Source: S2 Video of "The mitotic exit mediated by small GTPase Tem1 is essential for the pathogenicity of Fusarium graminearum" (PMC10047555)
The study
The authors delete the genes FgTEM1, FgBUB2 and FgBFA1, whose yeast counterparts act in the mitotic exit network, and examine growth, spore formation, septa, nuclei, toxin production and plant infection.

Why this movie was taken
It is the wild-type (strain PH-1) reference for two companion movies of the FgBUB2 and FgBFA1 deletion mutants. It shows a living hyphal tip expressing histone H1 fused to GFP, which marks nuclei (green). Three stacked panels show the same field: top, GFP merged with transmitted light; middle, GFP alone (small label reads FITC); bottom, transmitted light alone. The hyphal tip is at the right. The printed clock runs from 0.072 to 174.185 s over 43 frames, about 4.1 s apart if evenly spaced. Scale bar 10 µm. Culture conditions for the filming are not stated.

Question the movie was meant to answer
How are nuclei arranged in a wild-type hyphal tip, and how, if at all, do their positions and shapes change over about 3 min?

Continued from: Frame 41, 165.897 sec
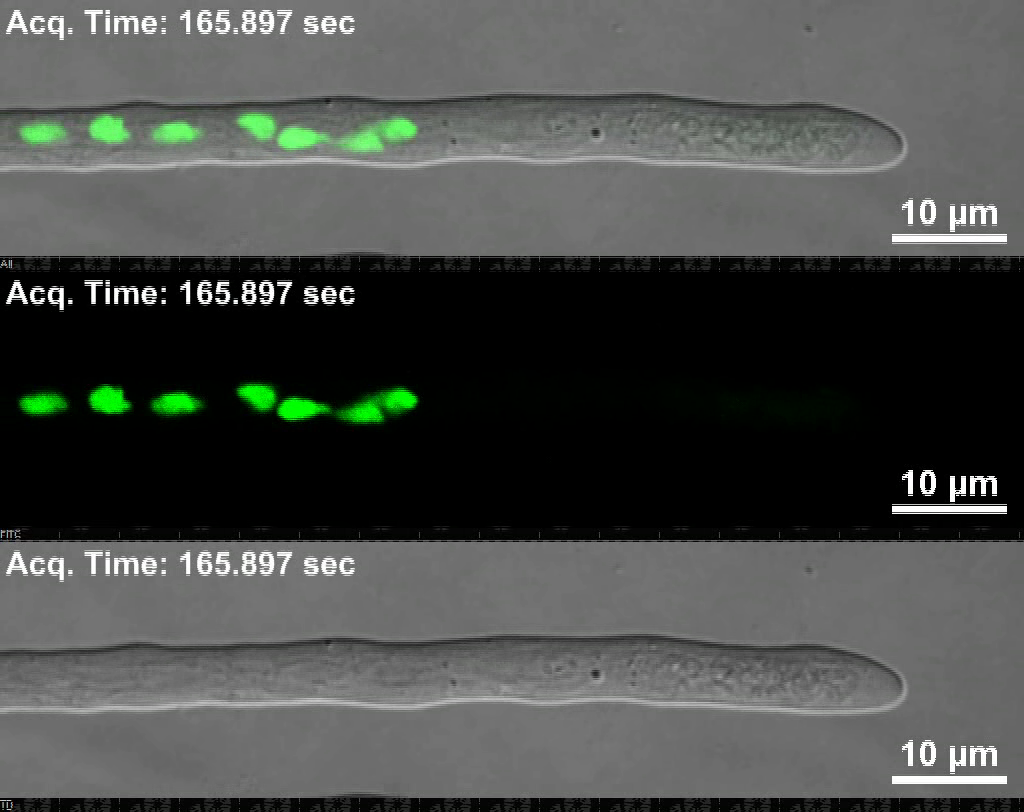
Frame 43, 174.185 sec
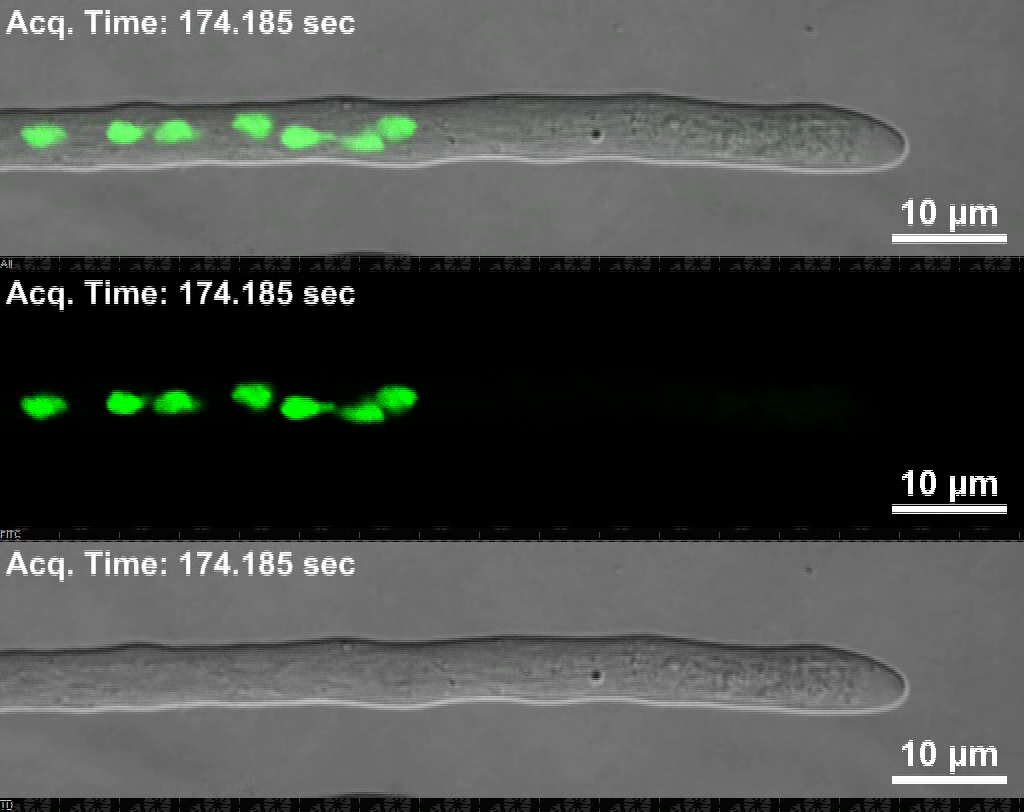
The second nucleus from the rear runs forward as most of the others pause. It covers about 1.3 µm in 8 s, in two similar steps, halving the gap to its stalled neighbour. The forward knob seen earlier did precede this run, and a faint histone H1-GFP point remains ahead of the rounded body, as a motor pull at the spindle pole body would predict. The dark granule stays still, so bulk flow is an unlikely driver here.

In the middle pair, the lower nucleus gains about 0.3 µm behind a sharper thread that still meets the leading pair at a dim seam, while its former partner slips back by about 0.4 µm and turns more nearly parallel to the hypha. That could be elastic recoil or a brief rearward pull.

The apex adds about 0.2 µm, and the nucleus-free zone ends near 43 µm, almost unchanged over 3 min. This wild-type tip thus keeps its leading nucleus at a steady distance while individual nuclei run, pass and reshape. No nucleus divides, so the movie shows interphase positioning and does not test mitotic exit.

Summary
This hypha extends at its apex while its nuclei follow at individual speeds. From 0 to 174 s the tip grew about 6.3 µm, slowing from about 3.3 µm/min at first to 1.2 µm/min at the end. Histone H1-GFP shows the leading nucleus holding 42-44 µm behind the tip throughout. The rear nuclei went faster: the one behind the pairs gained about 12 µm, shortening its distance to the leading nucleus. It stretched a dim forward thread early in its fastest run, at 67-83 s.

Between about 67 and 149 s the middle pair overlapped, then one nucleus passed the other. Its forward chromatin thread reached about 2 µm at 149 s and shortened by 166 s as the body caught up. No nucleus divided or visibly condensed, although clipped signal hides chromatin texture.

The large granule's net advance, about 6 µm, matched the tip, but its timing did not: it hopped diagonally at 46-58 s and nearly stalled after 133 s while several nuclei ran. Shared cytoplasmic flow may carry part of the movement, with motor pulls on microtubules probably adding the individual runs.

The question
In this tip the nuclei lie in file along the hypha, well behind a nucleus-free apical zone. All advanced overall, but unevenly: neighbours closed up, overlapped, passed and sometimes paused, and one slipped back briefly. Their shapes changed reversibly between ovals, wedges, rounded bodies and bodies with forward threads.

The movie answers clearly for this hypha. The frames at 0 and 174 s show the steady apical zone and closer file, 67-149 s the passing, and 133-174 s a thread growing and shortening. It answers only partly for wild type in general, because this is one hypha over 3 min, in projection, so identities during overlap are inferred. It shows no mitosis or septation.

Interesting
1. Forward chromatin points preceded runs, and two of them lengthened into threads as the nuclei ran. The spindle pole body, perhaps with attached centromeres, may be pulled ahead of a lagging nucleus. In an oomycete, a centrosome protein sits at the leading end of stretched nuclei and depolymerising microtubules reduces stretching (PMC6775453). The threads are clear; the cause here is moderately likely. Test: label the spindle pole body, centromeres and microtubules, then depolymerise microtubules or disable dynein.

2. The leading nucleus kept its distance while rear nuclei closed in. An active limit near the front could hold it, or it may simply ride the flow while rear nuclei receive extra pulls. The pattern is clear here; a regulated limit is speculative. Test: track many hyphae with inert particles as flow markers, change growth rate, and see whether the distance persists.

3. The apex slowed, became more tapered and shifted slightly toward one side. The vesicle supply centre may have moved off axis, or imaging light may have stressed the tip. The two mutant tips, filmed at the same frame interval, kept growing at about 3.6-4 µm/min with little or no slowing, so a general effect of imaging light is less likely, though strain and exposure may differ. The slowing is certain, the shape change modest, the cause unknown. Test: label the Spitzenkörper with FM4-64 and compare growth under transmitted light alone and at reduced fluorescence exposure.

